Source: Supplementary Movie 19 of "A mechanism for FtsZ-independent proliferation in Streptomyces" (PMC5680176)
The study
The authors delete ftsZ, the gene for the central bacterial cell division protein, in Streptomyces venezuelae, a bacterium that grows from its tips as branching hyphae. They film how wild-type and mutant mycelium grows and responds to damage.

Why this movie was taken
It is one of a series in which lysozyme, an enzyme that attacks the cell wall, is flowed over growing mycelium. Here, fragments of the ΔftsZ mutant were loaded into a CellASIC ONIX microfluidic chamber in TSB medium, with lysozyme supplied continuously at concentrations up to 10 µg/ml, the low dose of the series; the times of the concentration steps are not given. Single-panel phase-contrast view in grey, with no fluorescent marker. Frames are 5 min apart and play at 7 per second; 145 frames, so about 12 h if none were dropped. No clock or scale bar is seen in the first and last frames. The paper does not name the fixed dark squares and straight edges.

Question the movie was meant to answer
How does ΔftsZ mycelium respond to lysozyme over time, and do different parts of a mycelium respond alike or differently?

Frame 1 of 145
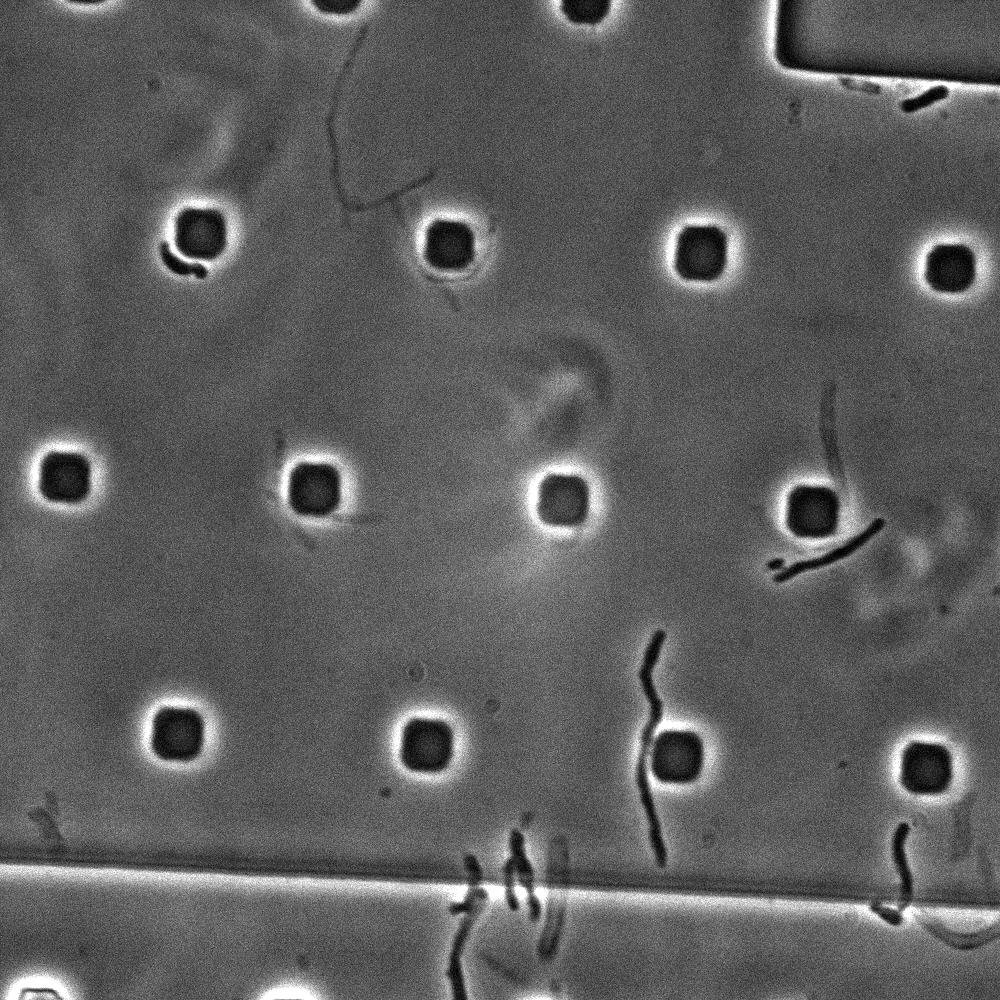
Streptomyces hyphae elongate at their tips, where the DivIVA-based polarisome directs new wall synthesis, and they branch by setting up new tips along the older lateral wall. In wild-type mycelium, FtsZ builds occasional cross-walls that can confine damage to one compartment. The ΔftsZ mutant lacks these cross-walls, so a breach could in principle drain a long stretch of cytoplasm unless the membrane reseals. Lysozyme cuts the glycan strands of peptidoglycan, and this low dose asks whether tips, branches and old walls can maintain themselves while being weakened, and whether they fail together or separately.

At the start, the chamber holds a sparse set of short fragments, several of them lodged against the fixed squares, which are probably chamber posts. The phase-dark pieces retain dense cytoplasm and are probably intact; a few carry short side projections that may be young branches. Other filaments are pale tubes, including one beside a dark fragment, and are probably empty walls that lost their contents when the mycelium was broken up for loading, although poor focus could lighten some of them. The starting population therefore already seems to mix filled and emptied hyphae. One frame cannot show which pieces can grow, or whether lysozyme has yet acted.

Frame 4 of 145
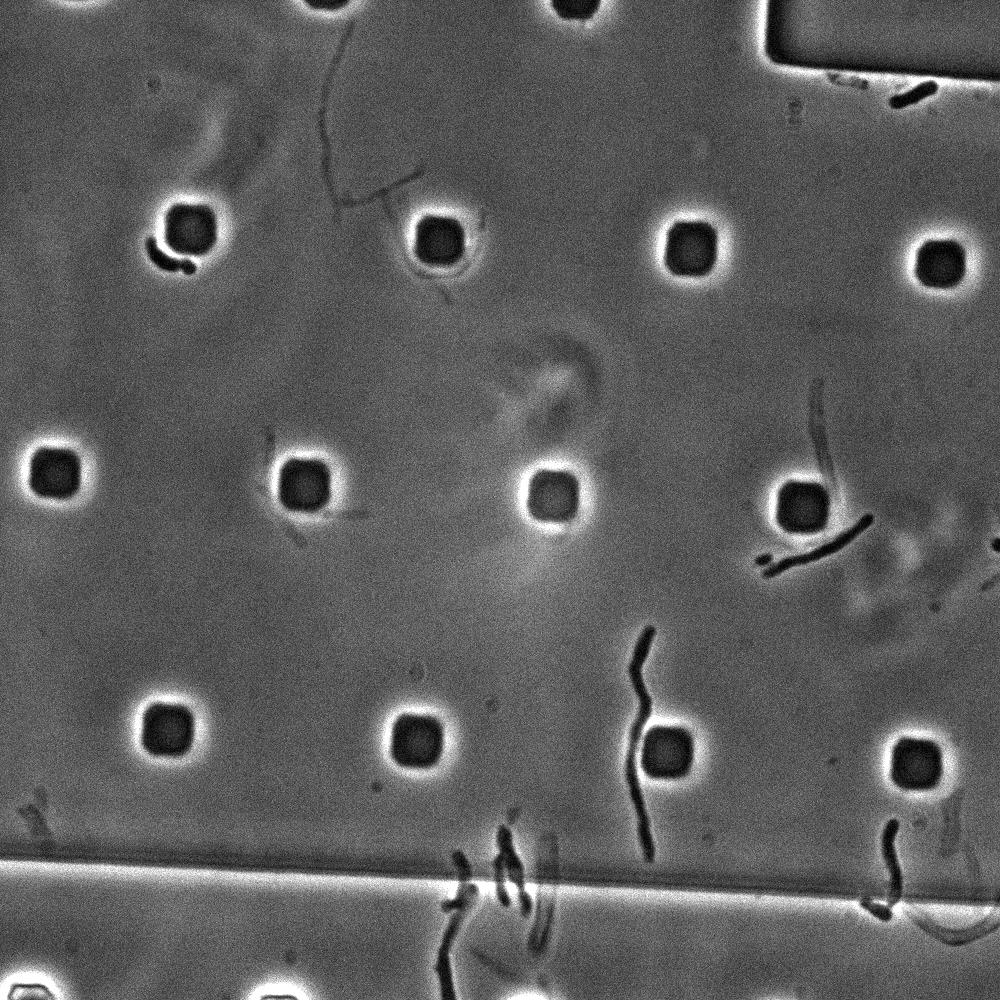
The dark fragments hold their contents over these 15 minutes, and none shows measurable tip growth, new branching or lysis. The whole field drifts slightly, but relative to the neighbouring posts both ends of the long hypha stay where they were, as do the ends of the shorter fragment with the pale tube beside it. In other Streptomyces work, active tips extend several micrometres per hour, enough to add about a hyphal width in this time. These fragments are therefore probably in a lag, resealing broken ends and rebuilding polarisomes after fragmentation and loading. Early inhibition by lysozyme could look the same, since we don't know when it arrived or at what dose.

The dark hyphae stay dense along their length, so any wall cutting has not yet caused a visible breach. The pale tubes neither refill nor extend, which fits empty walls, though 15 minutes is too short to exclude slow recovery.

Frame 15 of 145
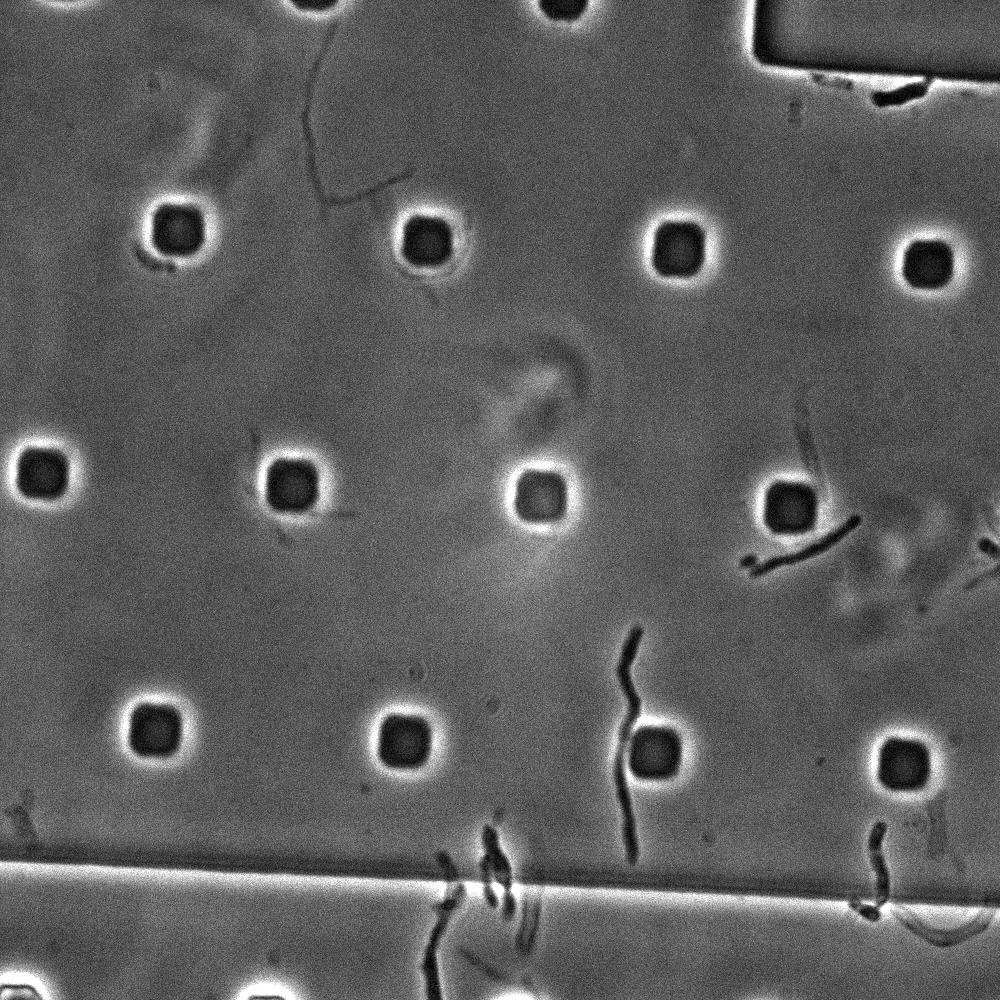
One short fragment, curved against a post, has lysed: it loses its dense cytoplasm between 15 and 20 min and stays a pale, still curved outline that fades slowly afterwards. Its wall therefore kept its shape while the membrane failed, as expected if turgor burst a local weak point. With no cross-walls, a short piece could empty at once. Lysozyme may have opened that breach, but loading damage that failed to reseal is also possible.

The short fragment beneath the chamber block has started to grow. From about 45 min one of its ends sends out a process narrower than the old fragment, which reaches the block by 60 min, so a new polarisome has probably formed there. The long hypha and the one beneath the neighbouring post do not lengthen, which extends their lag or inhibition to over an hour.

The short hypha crossing the chamber edge changes between about 20 and 35 min: its even contents become patchy and a pale gap opens behind one end and stays. Cytoplasm has probably been lost or pulled back locally while the rest of the hypha stayed filled. Damage is thus uneven between fragments and within one.

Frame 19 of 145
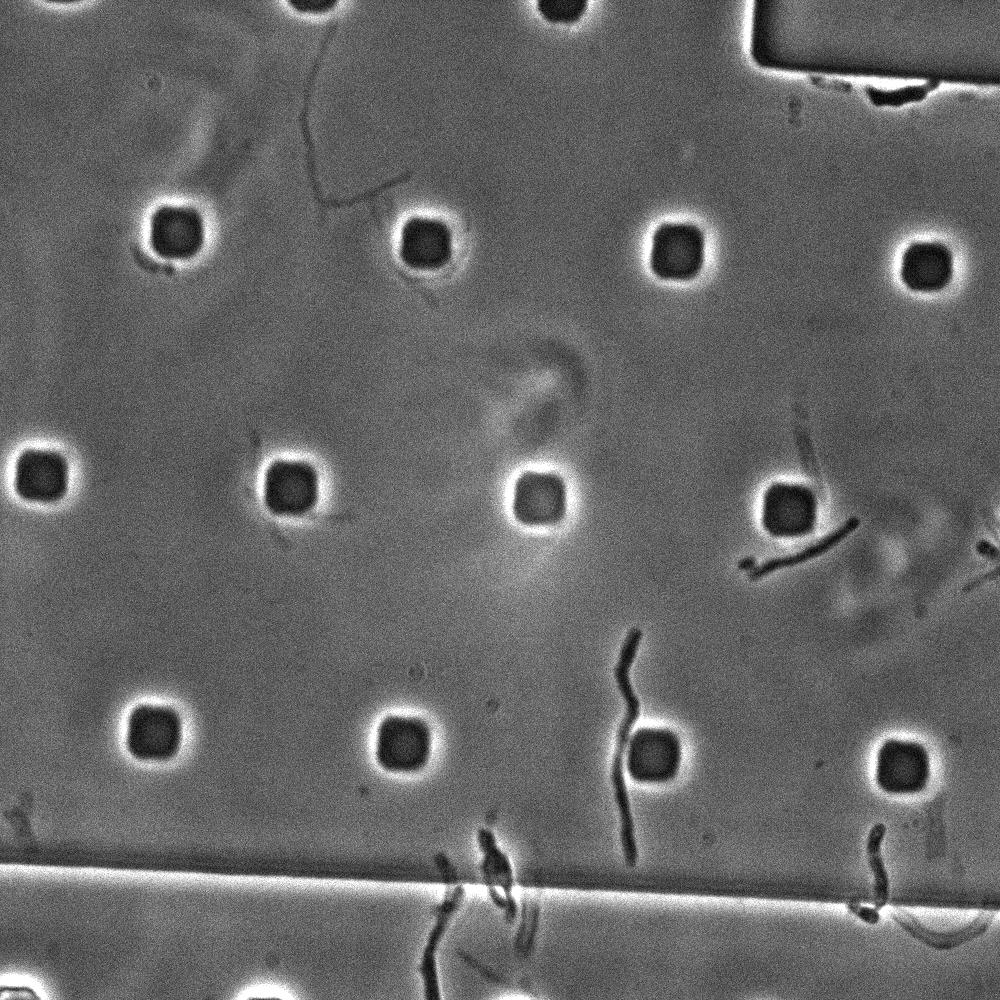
The mycelium is responding fragment by fragment. Beneath the chamber block, the growing fragment now extends at both ends: the first slim process lengthens along the edge, and a second emerges from the opposite end at about 75 min. What looks like bowing is mostly this new growth at each end, so flow is not needed to explain it, and probably two polarisomes are working in one short cytoplasm.

The long hypha against its post and the one beneath the neighbouring post do not extend. The short hypha crossing the chamber edge keeps its patchy contents and pale gap without draining further, so its damage stays confined to part of the hypha, perhaps by membrane resealing.

In the small clump across the lower edge, a hypha gradually becomes broader and paler inside, closing the gap between two strands that lay side by side. A weakened wall yielding to turgor could do this, although movement of overlapping filaments near the bright edge is an alternative. No fragment clearly empties in this interval.

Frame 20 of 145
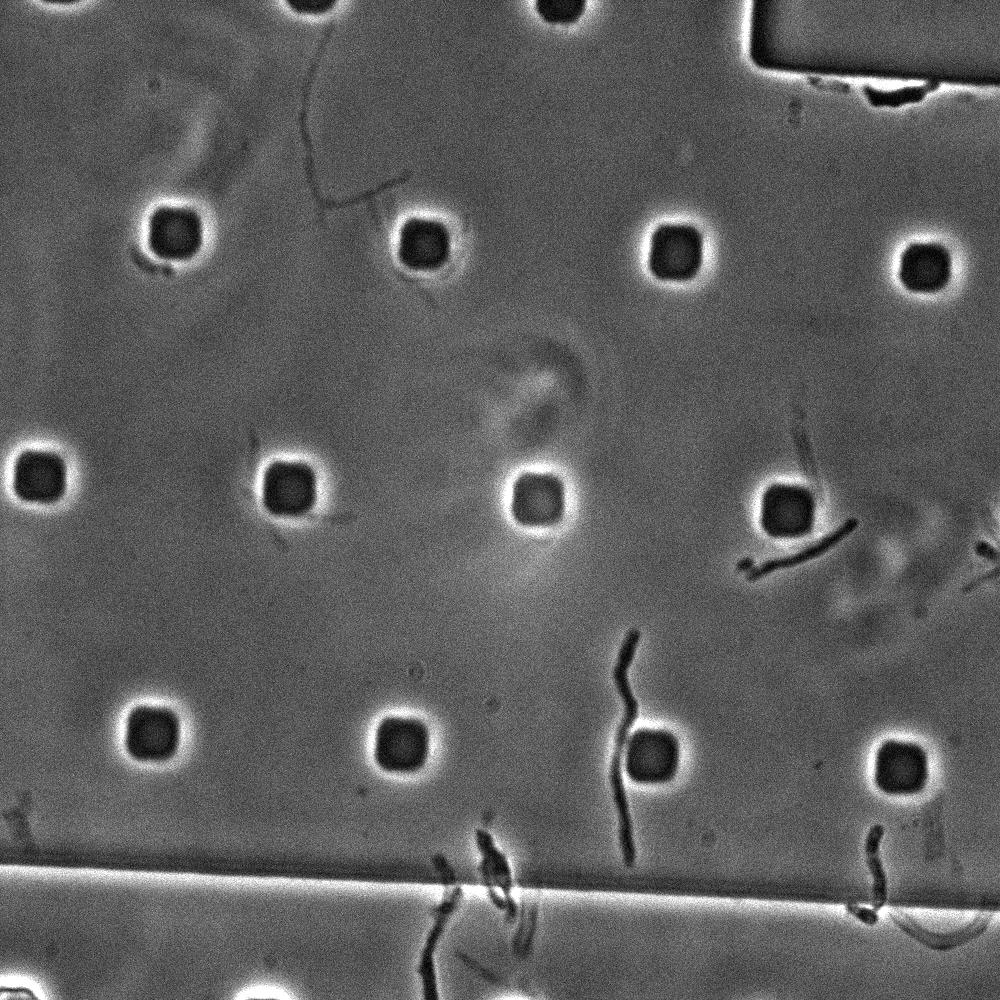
The mycelium changes little over these five minutes. The long hypha and the one beneath the neighbouring post neither extend nor lose contents, so their membranes still hold cytoplasm while visible tip growth remains off. The fragment beneath the chamber block keeps its two slim outgrowths, which advance too little here to measure. The clump across the lower edge stays broad and pale inside, so its swelling has not gone on to lysis.

The short hypha crossing the chamber edge still shows the pale gap that separates a dense cap from the rest. Because that gap has now lasted about an hour without widening or draining the hypha, a passing focus shift is unlikely. Cytoplasm has probably retracted or been lost there, and without FtsZ the boundary is more likely membrane than an ordinary septum.

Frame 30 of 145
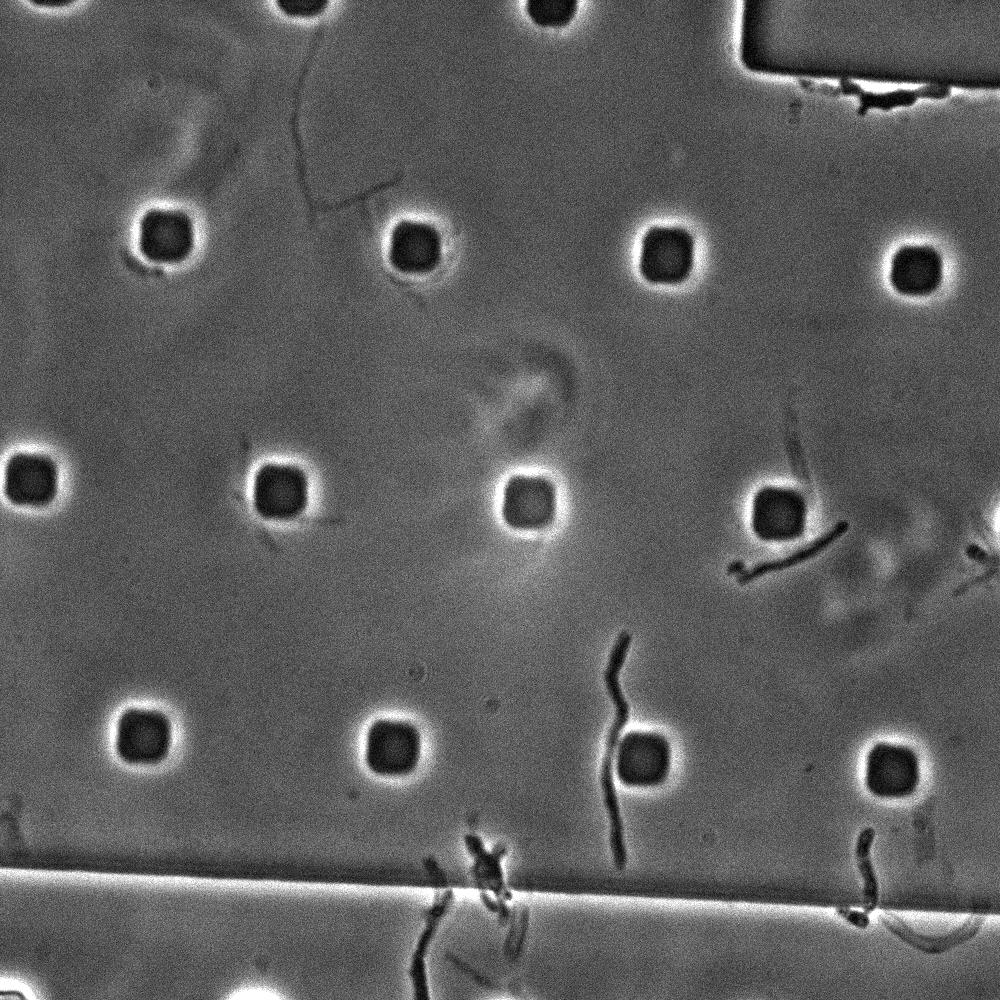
The mycelium now splits into growing, damaged and stalled parts. Over these 50 minutes the fragment beneath the chamber block extends along the edge in both directions and, in the last ten minutes, puts out a short side projection into the open channel. Probably a third polarisome has formed at this lateral site, so wall synthesis here outpaces any lysozyme cutting.

In the clump across the lower edge, the broadened hypha changes further. From about 115 min a stubby projection grows from its side, and about ten minutes later a small round bead appears near its lower end. The bead suggests membrane bulging through a weakened wall; the projection could be a similar bulge or an attempted branch.

The long hypha and its neighbour below the next post do not lengthen, so survival and tip growth are separable here, and the neighbour is slowly becoming paler. The pale gap in the short hypha crossing the edge persists, so this damage is lasting but contained. No further fragment lyses.

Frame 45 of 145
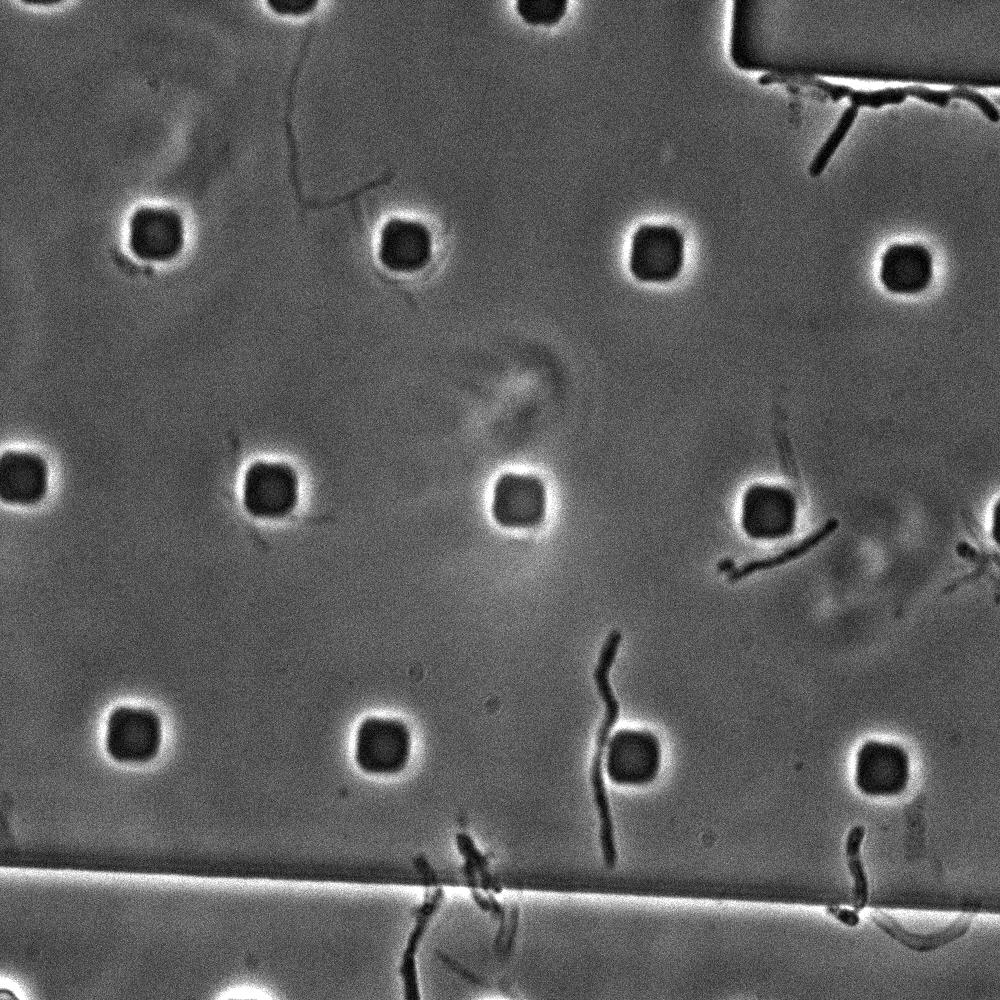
The mycelium's responses diverge further, with one fragment now in sustained polar growth. Beneath the chamber block, the side stub has become a straight branch several hyphal widths long, extending progressively over these 75 minutes. The parent also lengthens along the edge both ways, and one end turns into the channel. The branch stays evenly wide and dense to its tip, so new wall is probably inserted fast enough there to withstand any lysozyme cutting. Growth at several tips implies several active polarisomes in one cytoplasm.

The clump across the lower edge goes the other way. Its side projection rounds into a hollow, pale ball and the bead near its lower end enlarges, then between 200 and 205 min the swollen hypha collapses, leaving a narrow dark strand among pale outlines. Slow bulging followed by sudden loss fits a weakened wall letting the membrane balloon until it burst, so the projection was a bulge and not a branch. The strand keeps its dense contents, so it probably had separate or resealed cytoplasm.

The long hypha and its two neighbours still do not elongate.

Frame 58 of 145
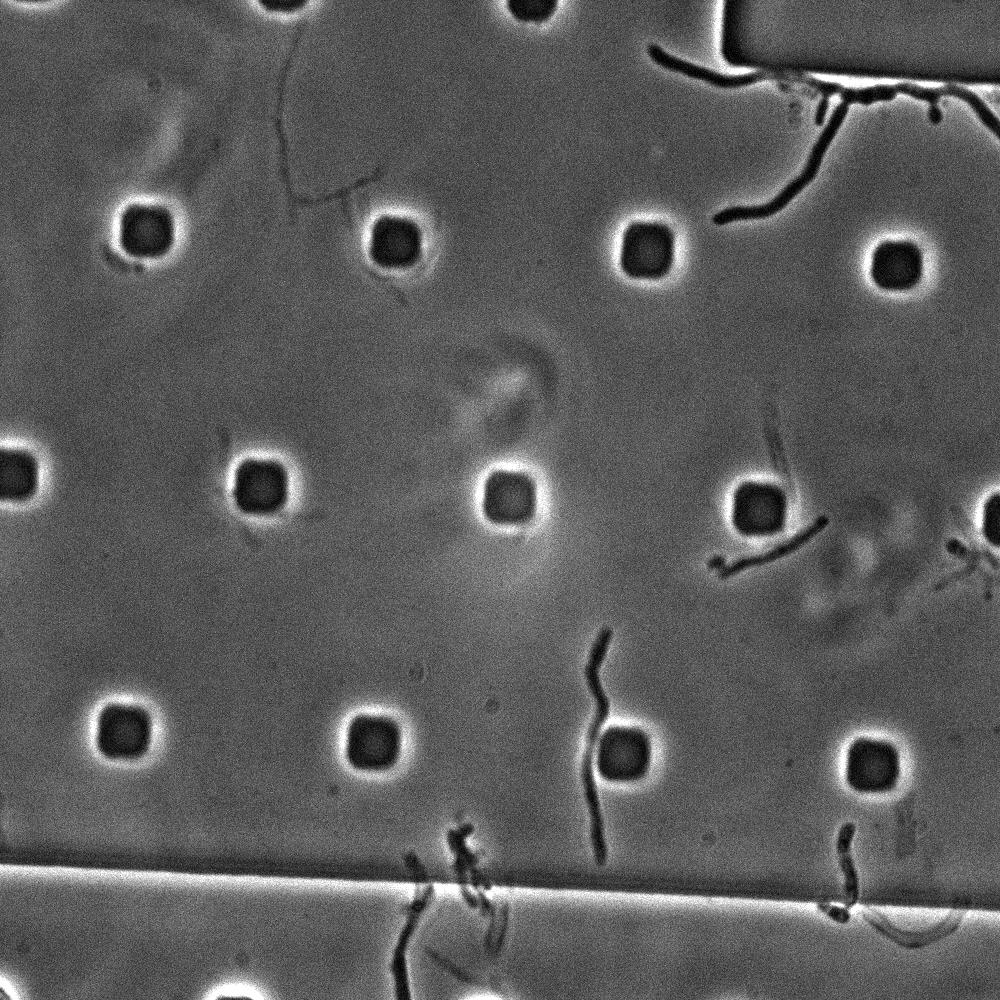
The fragment beneath the chamber block has moved from establishing tips to building a small branching mycelium. Its main branch more than doubles in length over these 65 minutes, speeding up at first and then advancing steadily. The older basal part keeps its shape while newly added hypha curves off, as expected if DivIVA-guided wall synthesis is confined to the apex. One parent end also grows past the block's corner into open channel.

Late in the interval, two short stubs emerge from the older lateral wall, one near the main branch's base. New polarisomes have therefore probably formed behind the existing tips, and FtsZ is not needed for this. The growing parts stay dense and evenly wide, so they tolerate whatever lysozyme dose is present.

The dense strand left in the clump has also restarted: from about 255 min its upper end broadens to one side and pushes out a short, dense stub. Growth thus returns about 50 minutes after the hypha beside it burst, probably once a new polarisome has formed there.

The long hypha and its two neighbours remain static. Nutrients reach the same chamber, so their stall is probably intrinsic or damage-related.

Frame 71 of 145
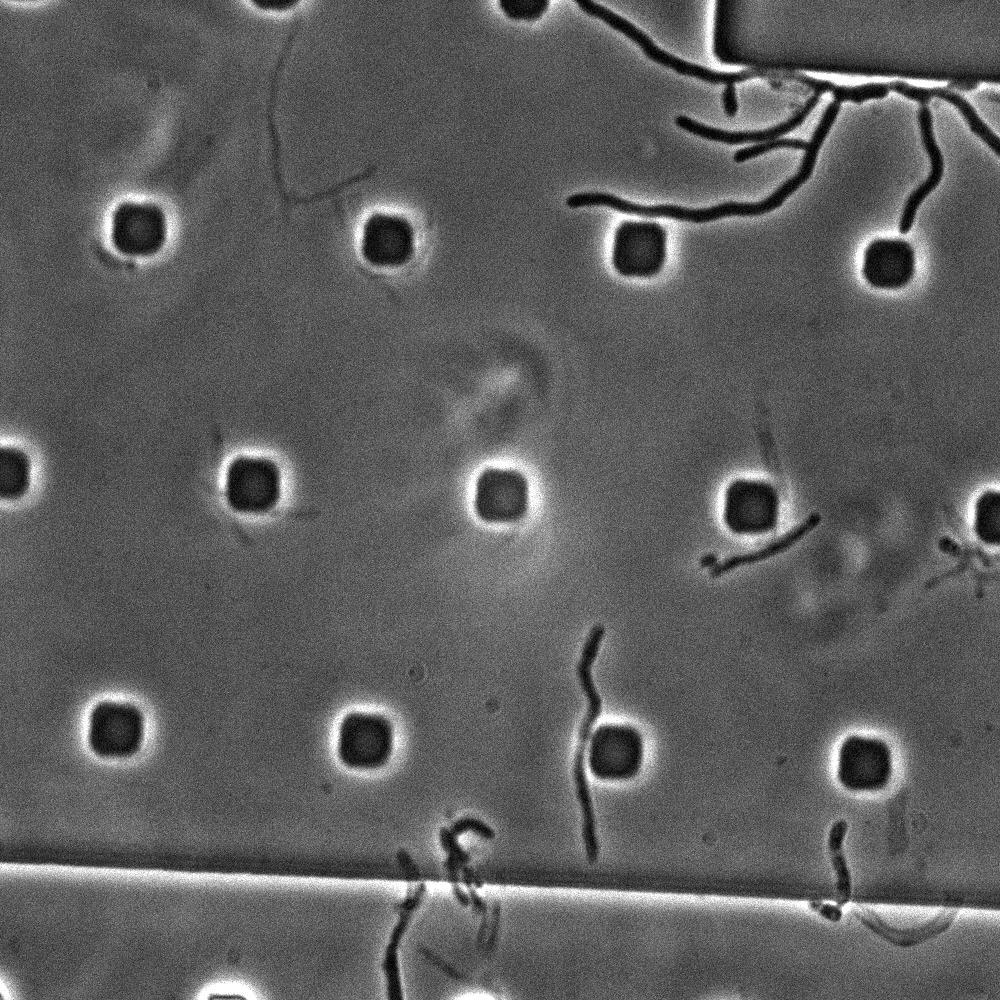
The fragment beneath the chamber block is now expanding by multiplying its tips. Its main branch lengthens at a nearly constant rate over these 65 minutes and does not stall where it meets a post, but slides along the post's face, so the apex keeps inserting wall despite contact. The two earlier stubs have become true branches, and new ones emerge from the main branch and, last, from the parent arm passing the block's corner. These extend together, so the shared cytoplasm probably supplies wall precursors to several polarisomes at once. No growing part pales or swells: wall synthesis still outpaces any lysozyme cutting.

The clump's new stub lengthens into a dense, curved projection, so this is sustained tip growth from the piece that survived. Its slow start compared with the established branches suggests a hypha still recovering beside the emptied remains.

The long hypha and its two neighbours stay static.

